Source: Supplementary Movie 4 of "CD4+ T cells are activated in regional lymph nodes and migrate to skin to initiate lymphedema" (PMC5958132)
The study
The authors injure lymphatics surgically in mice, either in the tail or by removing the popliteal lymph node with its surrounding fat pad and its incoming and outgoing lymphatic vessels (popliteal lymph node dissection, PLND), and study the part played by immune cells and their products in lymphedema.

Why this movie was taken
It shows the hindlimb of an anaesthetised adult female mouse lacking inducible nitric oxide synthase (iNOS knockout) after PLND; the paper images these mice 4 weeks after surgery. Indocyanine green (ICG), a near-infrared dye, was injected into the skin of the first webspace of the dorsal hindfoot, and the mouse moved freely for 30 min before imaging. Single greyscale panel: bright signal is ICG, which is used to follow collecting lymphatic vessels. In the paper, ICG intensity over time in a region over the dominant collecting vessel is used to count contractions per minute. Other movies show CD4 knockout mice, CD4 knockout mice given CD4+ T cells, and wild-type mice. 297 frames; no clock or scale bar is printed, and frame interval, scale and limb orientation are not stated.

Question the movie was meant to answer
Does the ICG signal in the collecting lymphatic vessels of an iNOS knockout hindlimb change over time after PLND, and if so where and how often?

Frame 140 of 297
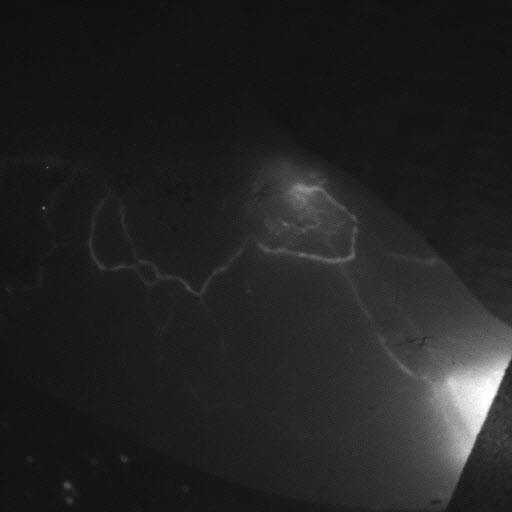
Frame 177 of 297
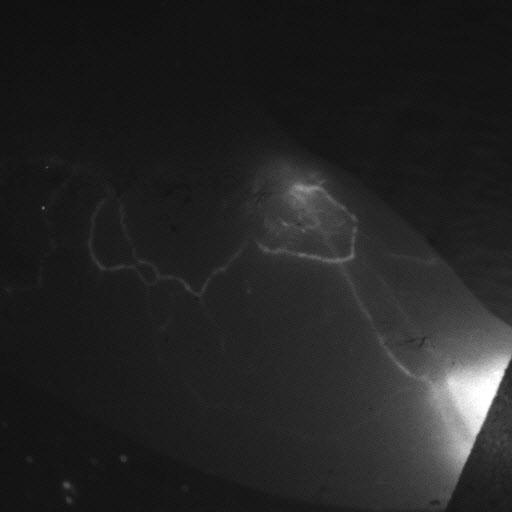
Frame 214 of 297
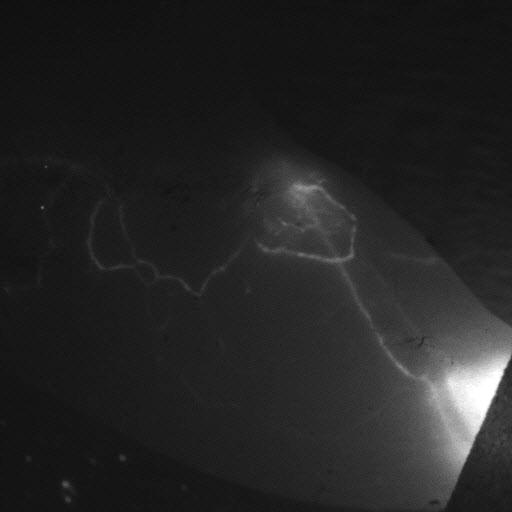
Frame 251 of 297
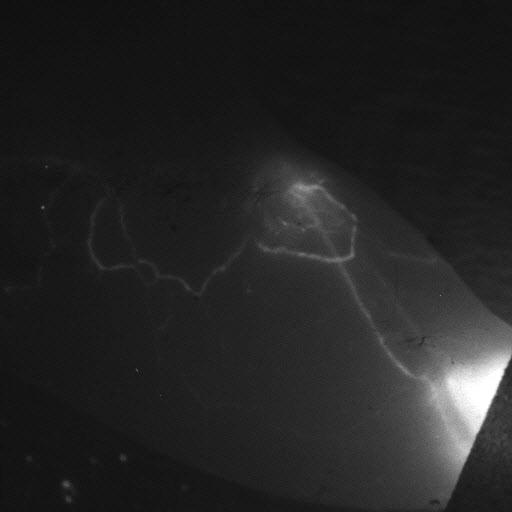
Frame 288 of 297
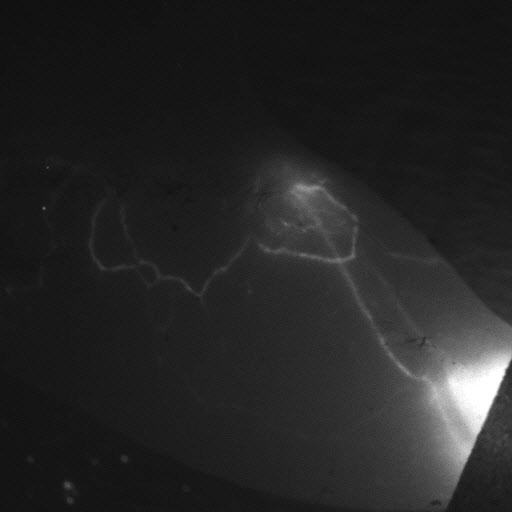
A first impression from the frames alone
One segment stops emptying and stays full while the next segment keeps contracting strongly. Seen: the loop limb loses at least 30% of its ICG about 25 times, all by frame 165, then stays bright with only small dips. The upper stretch still loses 37-50% at its late beats. Inference: the limb may have changed from pump to filled conduit or reservoir. Its pacemaker may be suppressed by stretch or flow, its stroke may be too small against a larger volume, or it may still contract while being refilled within the frame by the segment before it. This loss is local, so a systemic cause such as anaesthesia does not easily explain it alone.

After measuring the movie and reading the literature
One lymph vessel stretch fills, stops visibly emptying
In one leg lymph vessel of one injured mouse lacking iNOS, the stretch nearest the foot had 23 deep emptyings in the first 165 frames and none in the last 132, while the next stretch first weakened and then showed seven deep but widely spaced emptyings; why is not tested.

First, what is missing: wall diameter, pressure, flow, imaging faster than the beat and a second iNOS KO animal. The cause of this event is untested.

A collecting lymphatic moves lymph by squeezing one stretch after another, so ICG brightness falls as a stretch empties and returns as it refills. The finding says a stretch near the foot stops emptying while the next carries on. The pixels support that for one vessel in one mouse. The foot-side limb has 23 losses of at least 30%, all by frame 165, and none in the next 132 frames or at any of 15 later upper beats. Its baseline rises about 1.5-fold while its largest absolute loss falls from 86 to 22 units. The ridge is unsaturated and the image barely drifts. The upper stretch loses 33-50% at 7 of 7 beats from frame 208.

Limits matter. Eight small lower-stretch dips continue after frame 165, seven by frame 208. Deep dips become rarer, then absent, rather than simply shallower. The upper stretch is not spared: it weakens in frames 166-207, then beats only 2.3 times per 30 frames against 7.5-9 early. A whole-animal influence probably contributes.

My preferred reading, at about 45%, is that filling turns the foot-side stretch into a mostly passive reservoir. All stretches brighten, and delayed dips follow late upper beats in C (5 of 6), A (4 of 6) and B (3 of 6). Against it, the last three beats show none in B, deep beats thinned before B brightened, and the CD4KO vessel filled yet mostly kept its beats.

The chief rival is sampling. All 23 troughs of the Fig. 6f iNOS KO trace match the upper stretch's minima, implying about 7.1 s per frame. Early lower-stretch dips mostly refill within one frame, so faster refilling could hide contractions.

The same match shows that the paper appears to plot only about the first 10 of 35 minutes, from the upper stretch. The loss and the slowing are absent from the text and figures I opened.

Ex vivo, raised inflow is known to stop contractions travelling the full vessel (PMC12148206), and conduit behaviour is established. What is left as new is one live example. The exact pattern repeats in 0 of 3 other movies, though a WT vessel also has a segment boundary and fading waves, so nothing ties it to iNOS.

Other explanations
1. B still contracts but refills between frames, about 30%. For: about 7.1 s per frame; the 12 early B dips checked regained 0.70-1.54 of the loss in the next frame; deep dips keep their depth but grow rarer before vanishing, as missed samples would. Against: 7 of 7 late E beats were caught at 33-50%, with 0 of 7 showing a deep B dip, against 23 deep B dips to 45 E beats before frame 166. The refill contrast is modest: late E beats regain 0.55-0.97 in the next frame, and one (289) refilled within one frame. Not excluded.
2. Whole-animal decline (anaesthesia, cooling, ICG effect), with B no longer reached by the conducted wave, about 20% alone and likely contributory. For: E weakened in 166-207 and slowed; dropout of deep beats fits failed conduction; about 35 min of recording. Against alone: E amplitude recovers, B does not. Anaesthetic depth and temperature are unknown. The first reader's 'local, so not systemic' is only partly right.
3. Haze, saturation or dye concentration hiding dips, about 5%. For: foot brightens. Against: ridge unsaturated, background subtracted, absolute loss falls about fourfold.
4. Missing iNOS as cause: untestable with one iNOS KO movie; fading and segment-limited waves also occur in the WT movie.

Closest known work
Nearest: PMC12148206 (opened), rat mesenteric collectors ex vivo: imposed flow lowers amplitude and frequency, and raised inflow pressure stops waves conducting the whole length. Same: part of a vessel stops contracting strongly under load. Left as new: only an in vivo example in one injured iNOS KO limb, over minutes, with load unmeasured.
PMC7763507 (opened): review of flow-induced inhibition and pump-to-conduit behaviour (cites Quick 2007, Gashev 2002, not opened). Same principle, no side-by-side live stretches in the passages read.
PMC3744037 (opened): NIR rat tail; early transient differs from steady state, repeat ICG depresses function over weeks. No adjacent-segment split in the passages read.
PMC4785392 (opened): NIR of mouse flank collectors; tracer infusion activates contraction, deep anaesthesia may affect it. No segment dropout in the passages read.
PMC4726274, PMC4149501 (abstract openings only): iNOS inhibition and pumping in obesity; contractility after lymphadenectomy in mice. Segment detail not checked.

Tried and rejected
- Haze, saturation, drift and denominator growth as full explanations: rejected.
- Diameter: width does not change enough to use.
- A purely gradual fall, as I first wrote: withdrawn. The five-deepest average is gradual, but single deep dips keep about 0.5 depth until frame 165 and then vanish.
- 'After most late upper beats the lower stretch gives up dye': narrowed; B in 3 of 6, A in 4 of 6, C in 5 of 6.
- 'Upper stretch unaffected': rejected.
- A 2 s or 2.6 s frame interval: rejected in favour of 7.1 s.
- A trace along the vessel inside the ring, downstream of E, gave no clear result.
- No tool calls remained to run further tests.

